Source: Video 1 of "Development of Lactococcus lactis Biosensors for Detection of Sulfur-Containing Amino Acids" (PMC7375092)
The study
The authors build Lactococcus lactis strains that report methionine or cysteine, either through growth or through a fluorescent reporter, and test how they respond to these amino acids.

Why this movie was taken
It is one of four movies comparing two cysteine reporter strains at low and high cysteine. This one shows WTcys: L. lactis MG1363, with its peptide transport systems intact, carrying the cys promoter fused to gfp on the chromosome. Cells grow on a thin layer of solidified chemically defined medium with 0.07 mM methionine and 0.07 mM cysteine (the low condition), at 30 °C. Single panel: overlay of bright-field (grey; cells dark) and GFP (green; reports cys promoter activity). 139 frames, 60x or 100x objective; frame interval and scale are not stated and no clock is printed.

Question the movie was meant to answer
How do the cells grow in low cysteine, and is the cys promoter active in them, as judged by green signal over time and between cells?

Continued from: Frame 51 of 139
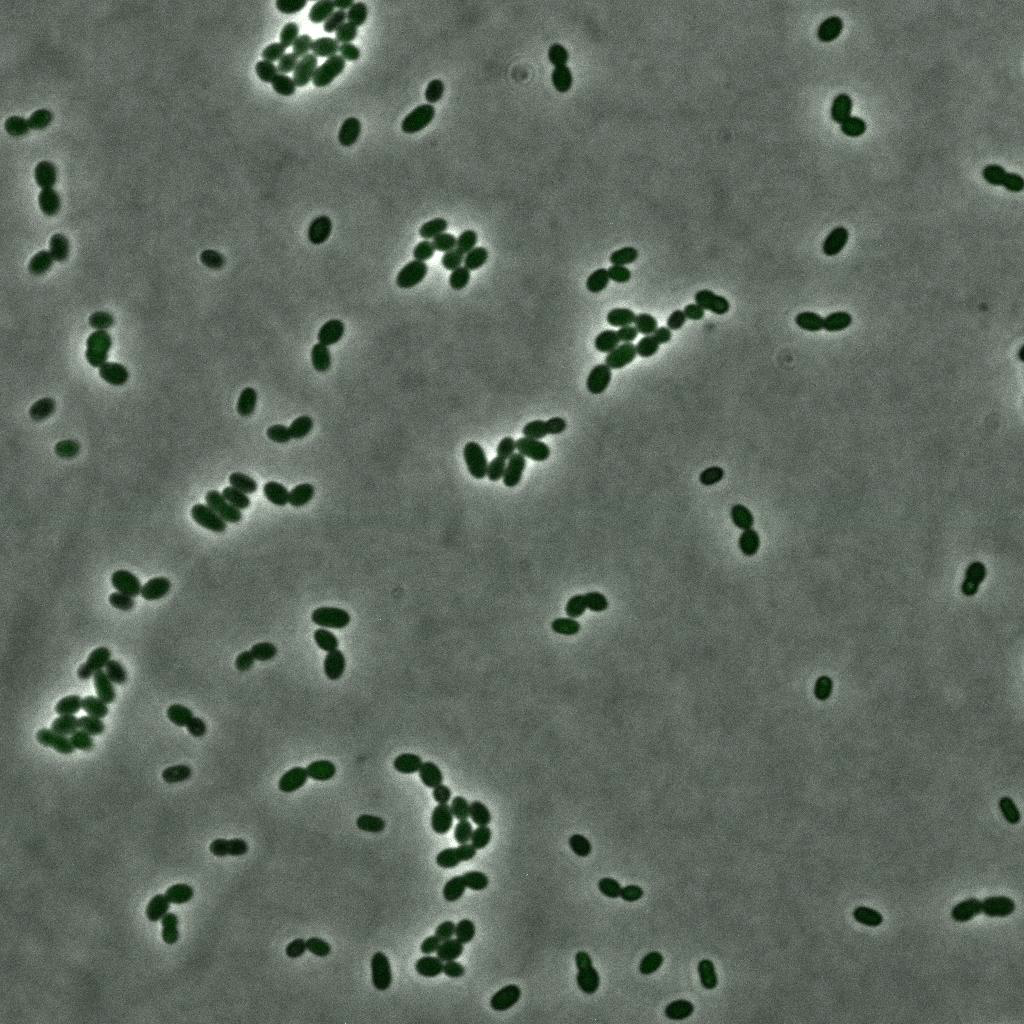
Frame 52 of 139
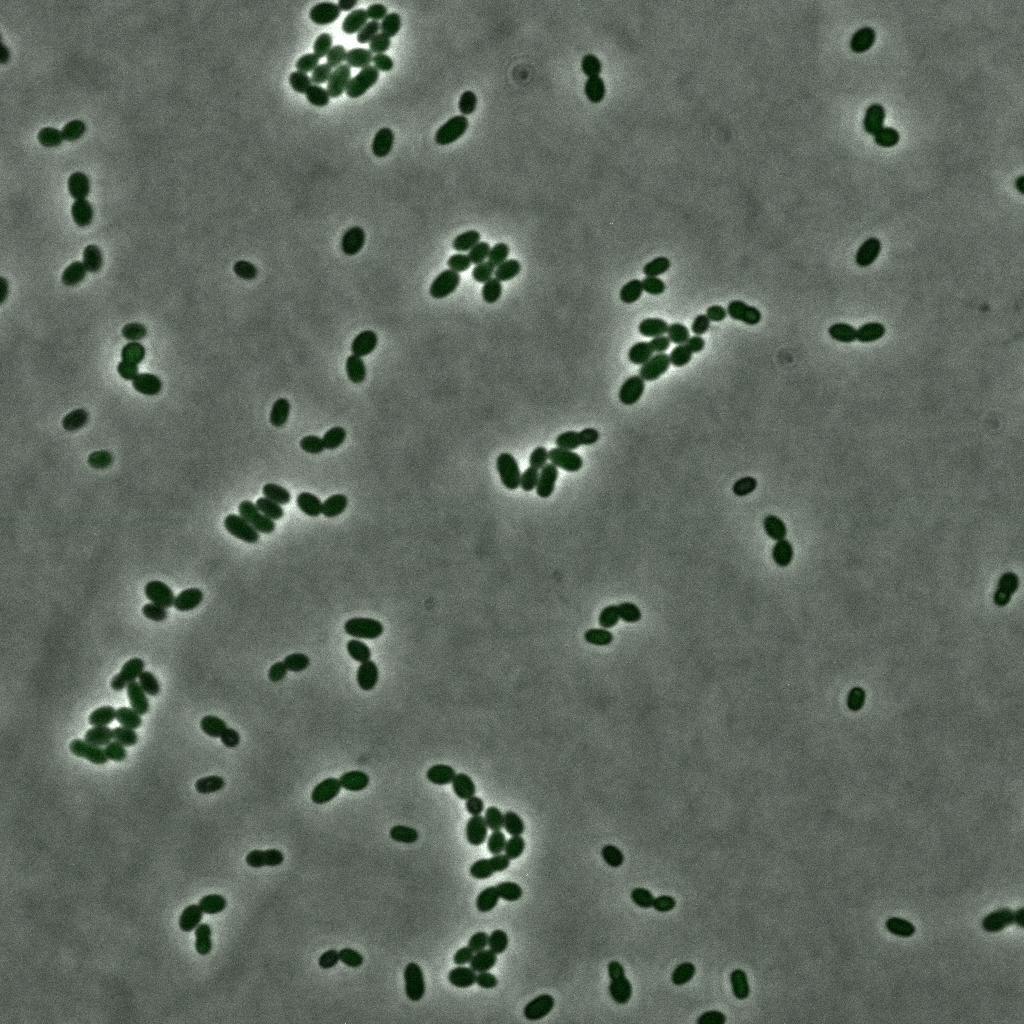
One more septum resolves in one of the few growing groups, while most of the population stays nearly static. In the three-cell chain just beyond the two pale single cells, the longer middle cell becomes two rounded, offset daughters with a notch between them within this single step. That cell had already elongated and begun to waist over the preceding frames, so this is the last, abrupt stage of a growth-driven division. The end cells stay the same distance apart during the step itself, which fits wall hydrolases finishing the cut through a complete septum until turgor snaps it open. A small focus change may sharpen the notch, but it would not easily explain the sideways kink.

The focus change probably also explains the pale rims and centres in a few other cells, such as the small end cell of the pair above the grey rod, so I do not count these as new leakage. The rest of the field shifts as one sheet. GFP stays weak, including in the new daughters, with no sign of cys promoter induction.

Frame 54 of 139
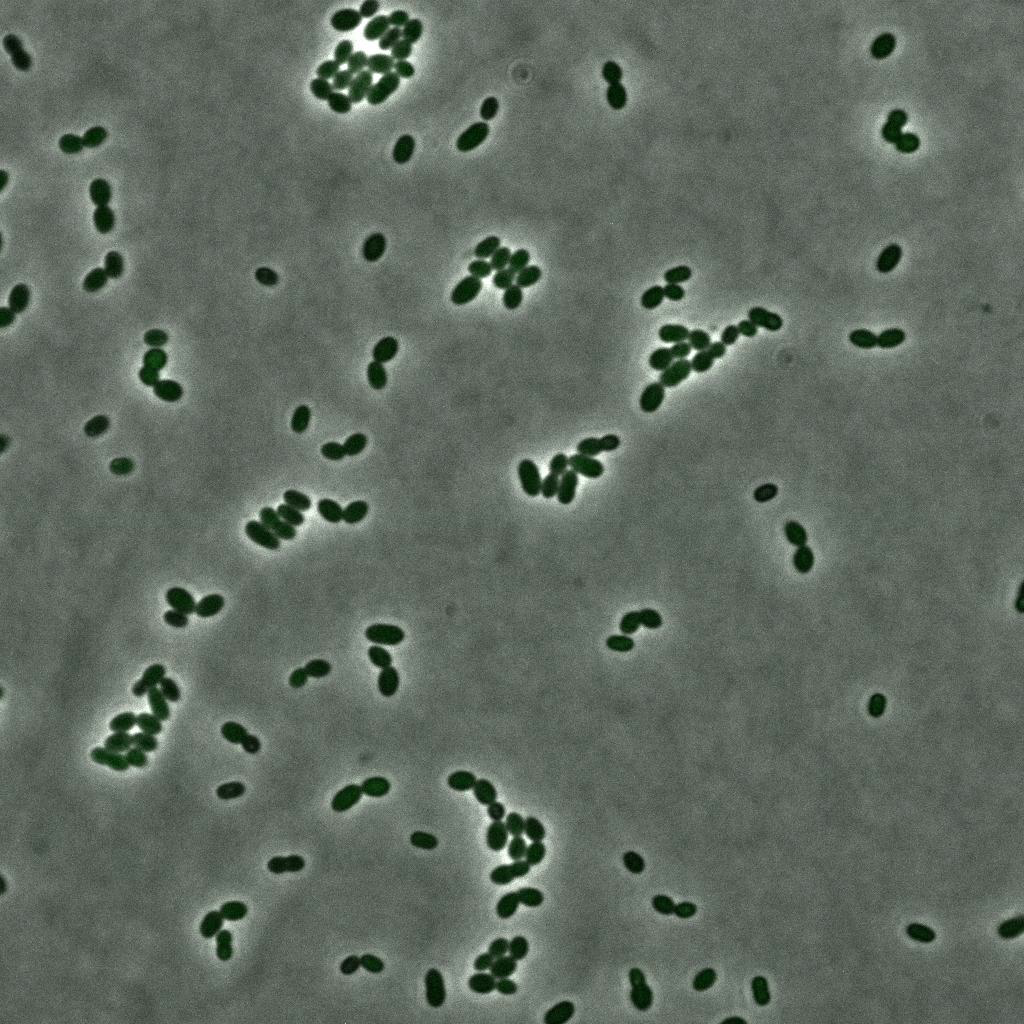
Another septum resolves in a growing group, while most of the population remains nearly static. In the V-shaped group on the upper flank, the longer arm gains a clear notch and kinks, so the group now reads as three units. Its overall span is unchanged because the new daughters fold, but its area rises by about 8% in these two steps, so the division accompanies growth. As in the chain beside the pale singles, whose new notch persists, wall hydrolases then open the finished septum abruptly.

Two small cells linking the branching cluster to its outlying pair swing first away from that pair, opening a gap, then back towards it, straightening the arm. They neither grow nor swim; they are probably loosely held in the liquid film and pivoting at a weak junction or being nudged by thermal motion.

Elsewhere, shrunken and pale cells hold their size, and GFP only flickers, with no sign of cys promoter induction.

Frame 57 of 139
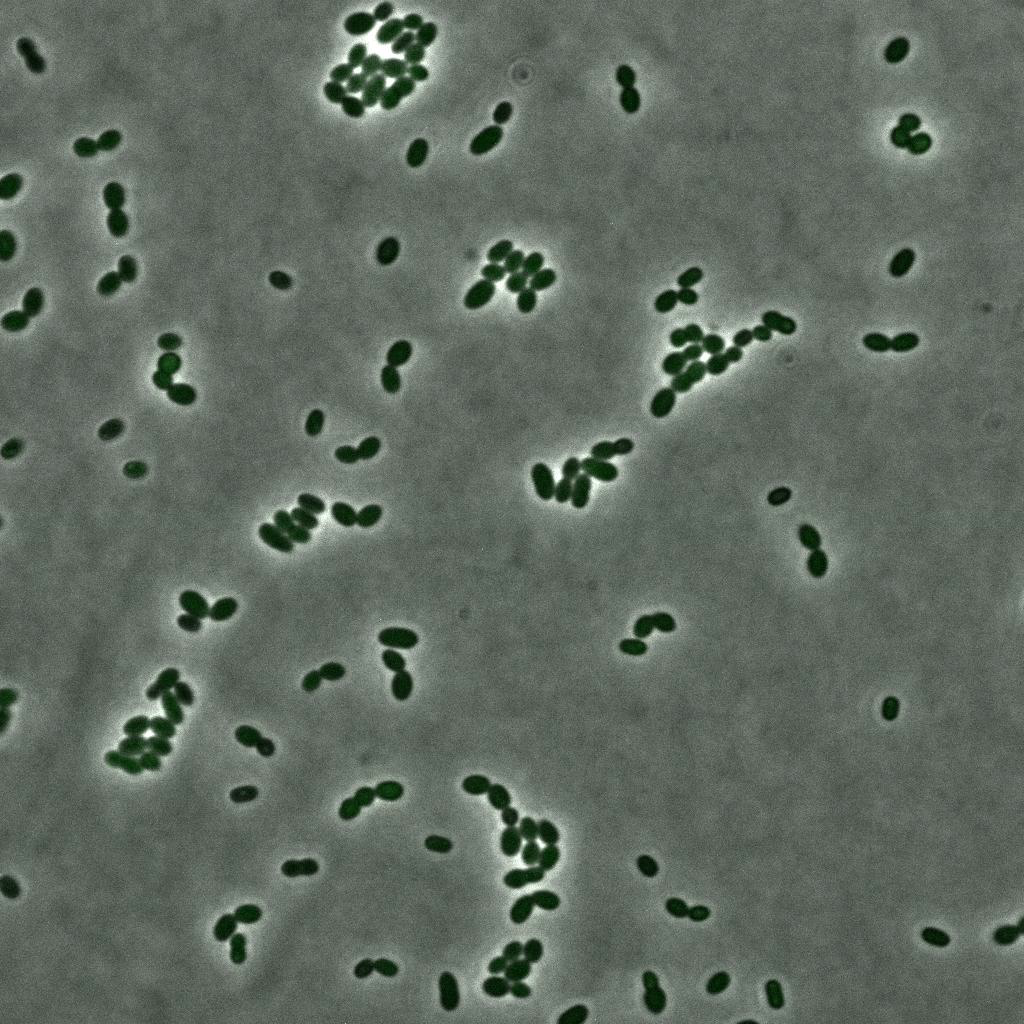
The growing minority divides faster and is clearly adding mass. The longer member of the pair beside the curved chain resolves into two, making a bent three-cell chain; the group gains about 10% in area and 13% in length over this interval, more than rounding of new poles would give. The V-shaped group gains about 8% in area. In the branching cluster, an elongated cell on the upper margin becomes two rounded daughters that occupy nearly the original length. Over the same frames, isolated non-growing cells do not enlarge, so the difference lies between cells rather than in focus.

The V-shaped group folds abruptly into a compact triangle, most likely because its newly split end cell swings about a remaining wall attachment, with capillary forces perhaps drawing it in. Brighter centres there suggest that some cells are tilting out of plane.

Shrunken cells do not recover. The new daughters show GFP like their parents', and the others only flicker, so increased cys promoter activity is still not evident.

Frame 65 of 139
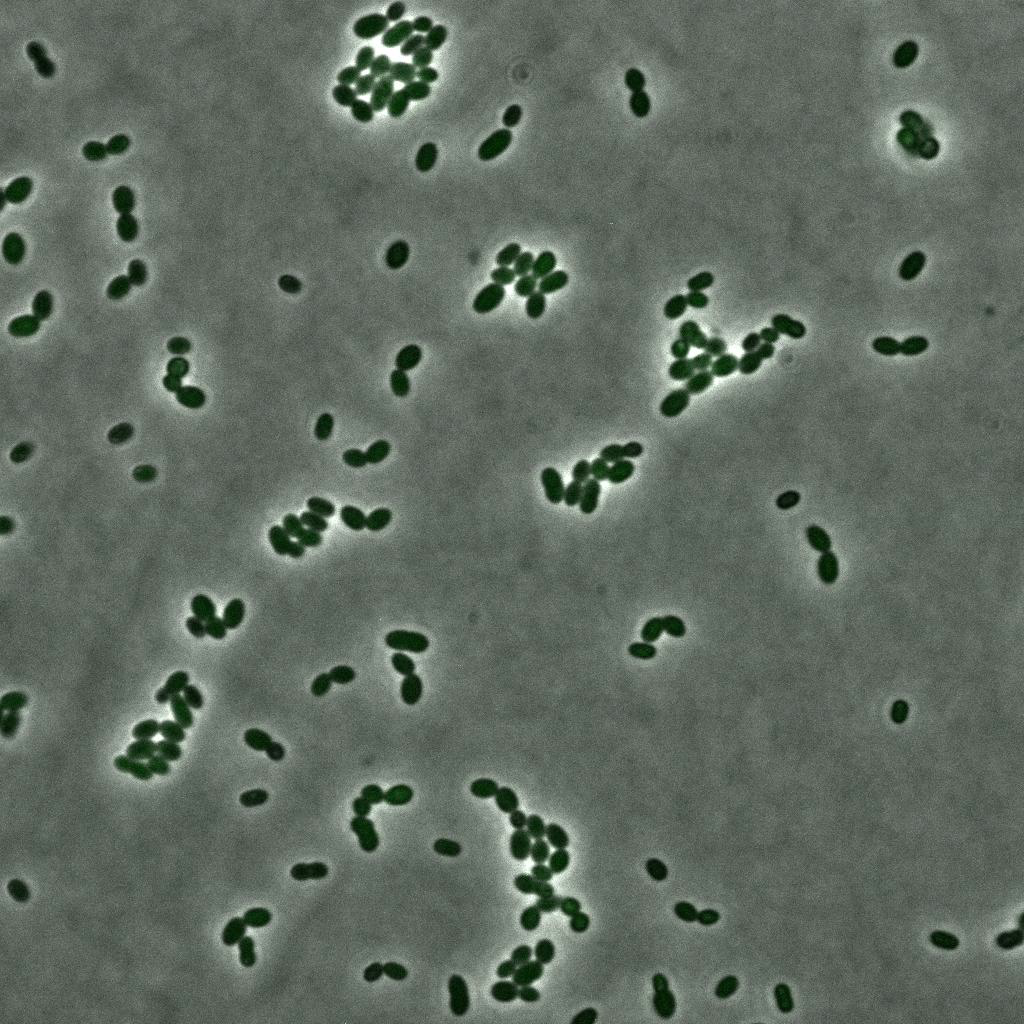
Growth accelerates in a minority of lineages, while most pairs, singles and pale cells keep their size. The bent chain beside the curved chain gains both units and about half again in area: its end cell swings out, enlarges over several frames and ends as a waisted pair. In a three-cell group with one grey member, a large intact cell also elongates, then splits late in the interval into daughters that together are longer than their parent, while the grey cell stays small.

At the lower end of the curved chain, multiplying cells spread sideways, and the branching cluster opens internally as its arm folds. Growth against persistent wall attachments probably buckles these chains, though weak junctions could also pivot.

Some crowded cells, including the compact triangular group, show bright centres as they overlap or tilt out of plane. This, together with the brief brightening of the bent chain's end cell, is weak evidence for cys promoter induction. Most growing cells keep a similar GFP signal per area even as they enlarge, which requires some continued synthesis if the signal is mainly GFP.

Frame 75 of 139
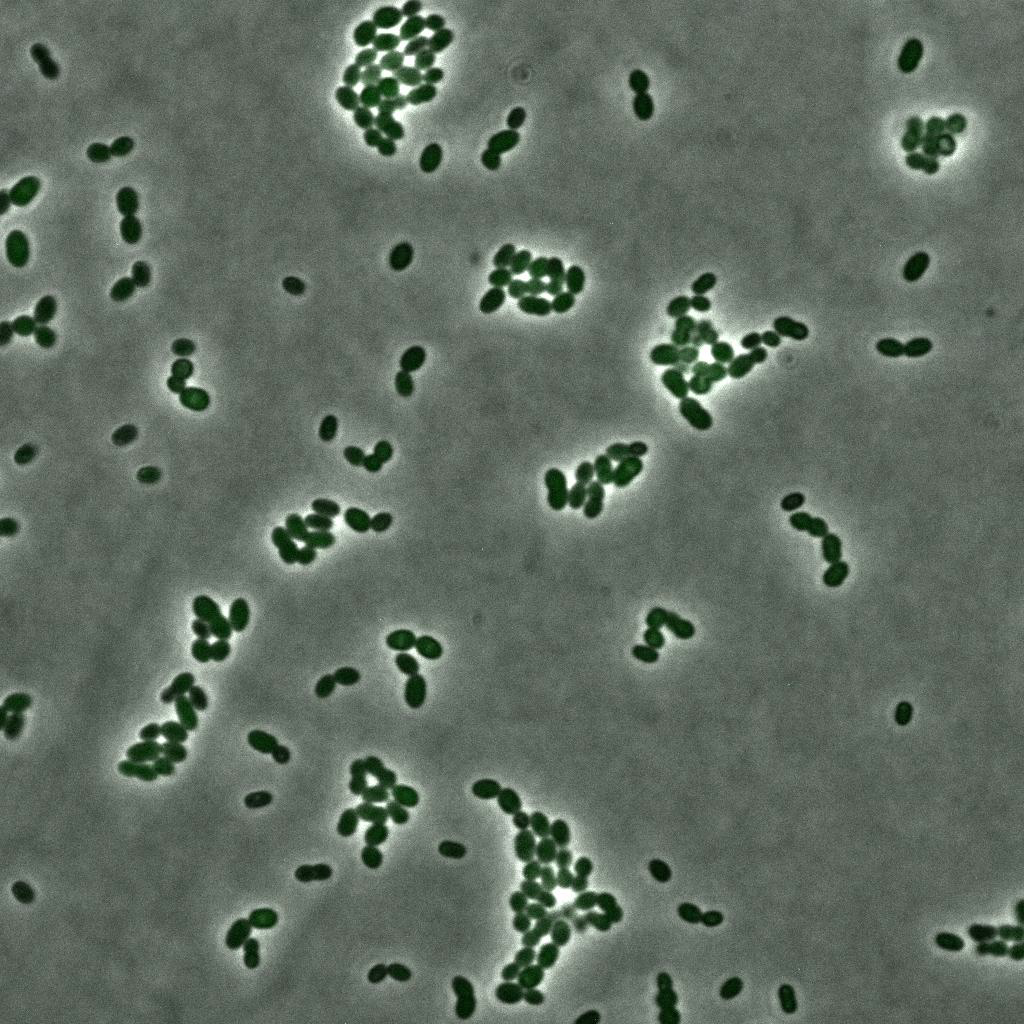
The population has split into growing lineages, which now multiply quickly, and cells that remain static or damaged. The bent chain beside the curved chain roughly doubles its cell number, and the compact triangular group opens into a patch of about nine cells, so crowding there clearly includes growth. The pair below an isolated small cell elongates first, then resolves into a kinked four-cell chain. Meanwhile many isolated pairs and the shrunken or pale cells keep their size. Since all share one medium, this unequal recovery probably reflects differences in cell condition or internal reserves.

As daughters elongate while still attached by wall material, their chains probably buckle, which would explain the loops and enclosed gaps in the central cluster and curved chain.

GFP now separates the two classes. Some static cells and pairs lose about 15–30% of their signal per area, whereas most growing groups hold theirs or gain up to about 30%, although growth should dilute carried-over GFP. In one short chain beyond the pale singles, an intact end cell brightens by more than a third with little enlargement. The growing cells are therefore making new fluorescent protein, so the cys promoter is probably active in them, although autofluorescence could contribute.

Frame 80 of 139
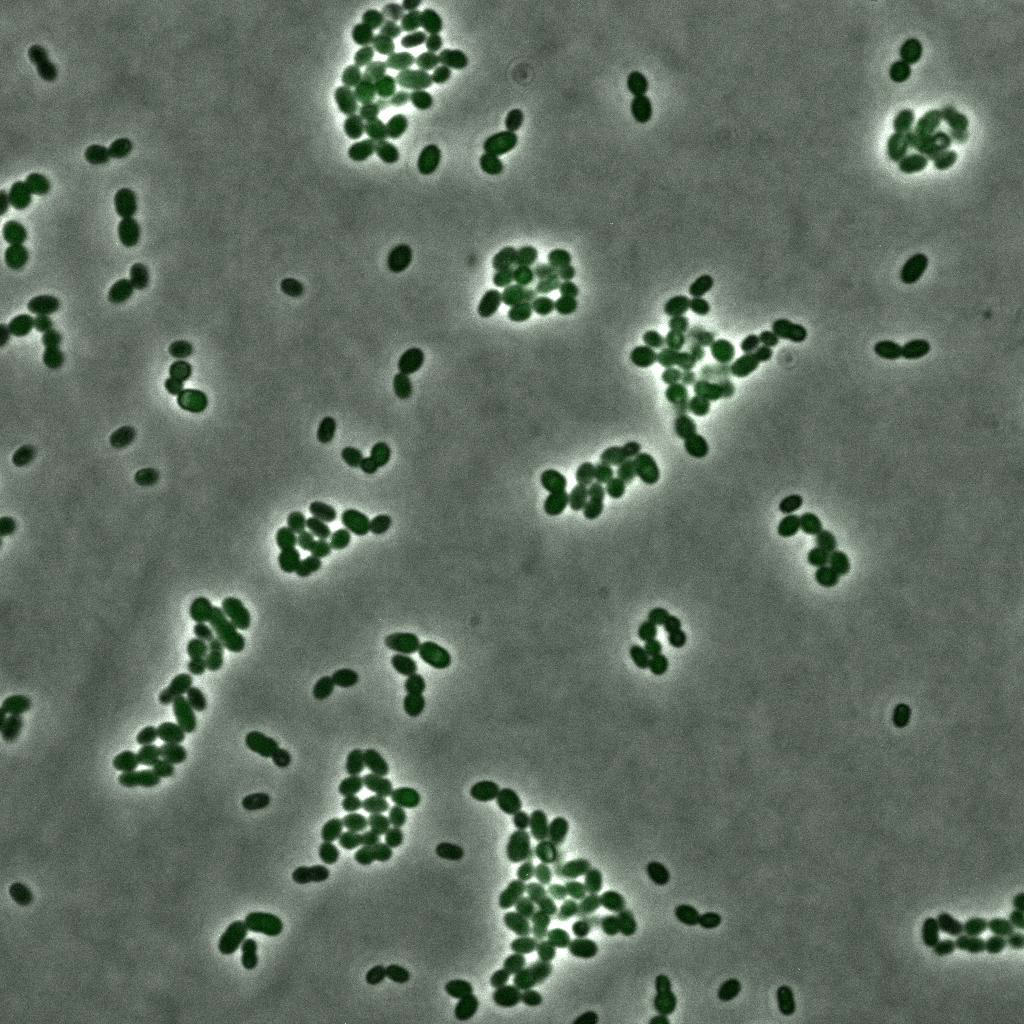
Growing lineages keep multiplying, and more cells are leaving lag late. The isolated single cell above the small crowded patch on the upper flank lengthens within about two frames and becomes a waisted pair longer than its parent. In the nearby V-like group of four, one outer cell elongates while another resolves into two daughters. Staggered exit suggests that some quiet cells were viable and needed longer to rebuild metabolism, whereas shrunken and pale cells still do not grow.

The colonies are also changing shape. The two-by-one group becomes a hook of about seven cells, and the tip of the kinked four-cell chain folds into a clump as it divides. The central block fills its internal gap, with some cells blurring as they probably tilt or ride out of plane. Incompletely separated daughters seem to push chains into buckles, while contact and perhaps capillary forces align them side by side.

Most multiplying groups now brighten by about 10–25% in GFP per area in only five frames, while static cells dim further. The rise occurs in small chains as well as crowded patches, so overlap alone does not explain it, and it outpaces dilution. The undivided cell flanking the bent chain's colony brightens too. Modest cys promoter induction in growing cells is the simplest reading, perhaps as cysteine begins to run down, though nothing here measures cysteine.

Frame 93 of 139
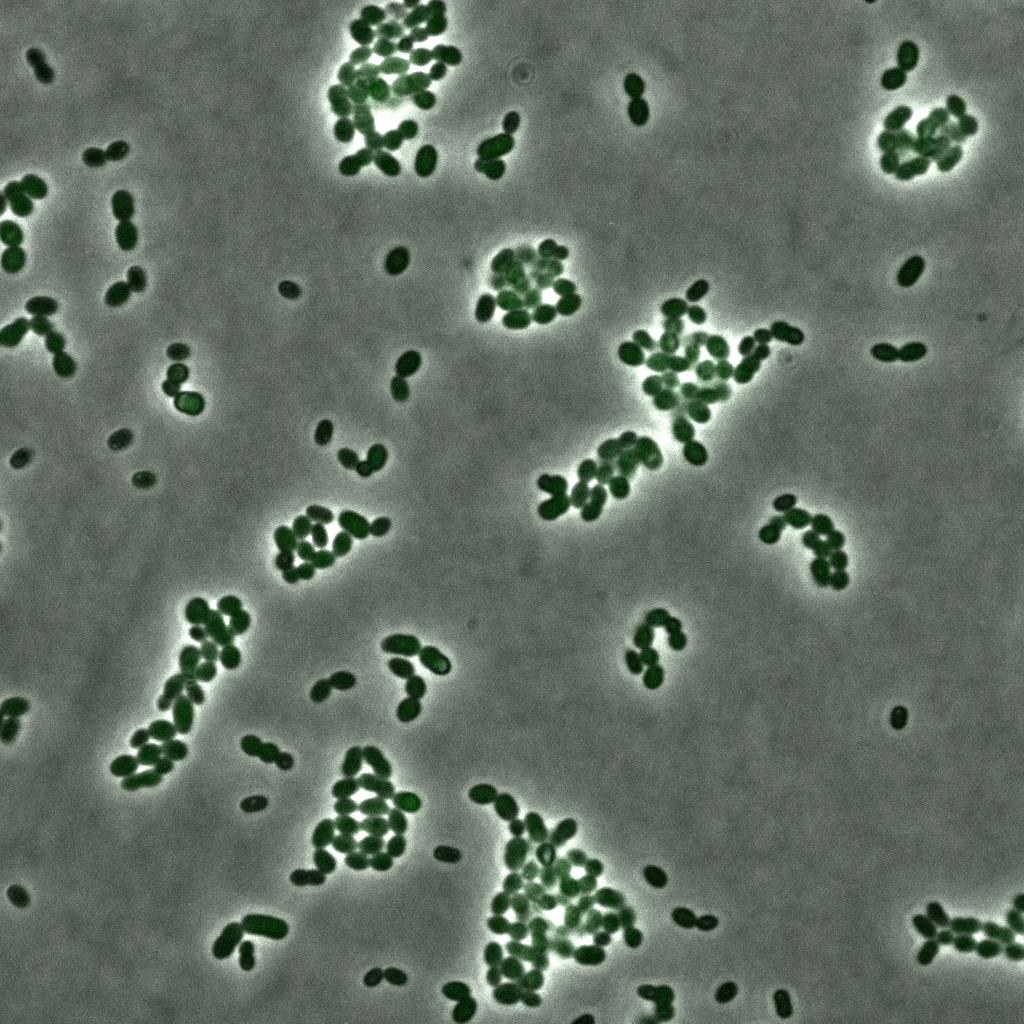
Growth in the multiplying lineages is slowing sharply. Cell area across the field rises only about 11% over these thirteen frames, about what the previous five frames added. The hook-shaped chain gains little, and the central block adds few cells. Because slowing spans separated colonies, a shared limit such as falling cysteine or methionine, or lactic acid build-up, is plausible, but the movie cannot separate these.

Division has not stopped: the hook's larger neighbour chain adds several cells and opens into an arch, and the rod with a small end cell resolves into three units while lengthening by about 14%. Early in the interval, the uppermost colony's lower cells spread into an X, probably chain strain released at a weak junction.

One cell in the V-like group develops a pale interior with a brighter rim and looks shorter, suggesting leakage, though tilt could contribute.

GFP per area in the growing lineages peaks early in this interval, then slips by roughly a tenth by its end. The peak coincides with the slowdown, as expected if synthesis briefly continues while dilution falls, or if cysteine depletion raises cys promoter activity. The cell flanking the hexagonally packed colony, an undivided member of that lineage, is the exception: it continues to brighten, so it is accumulating GFP and not merely escaping dilution.

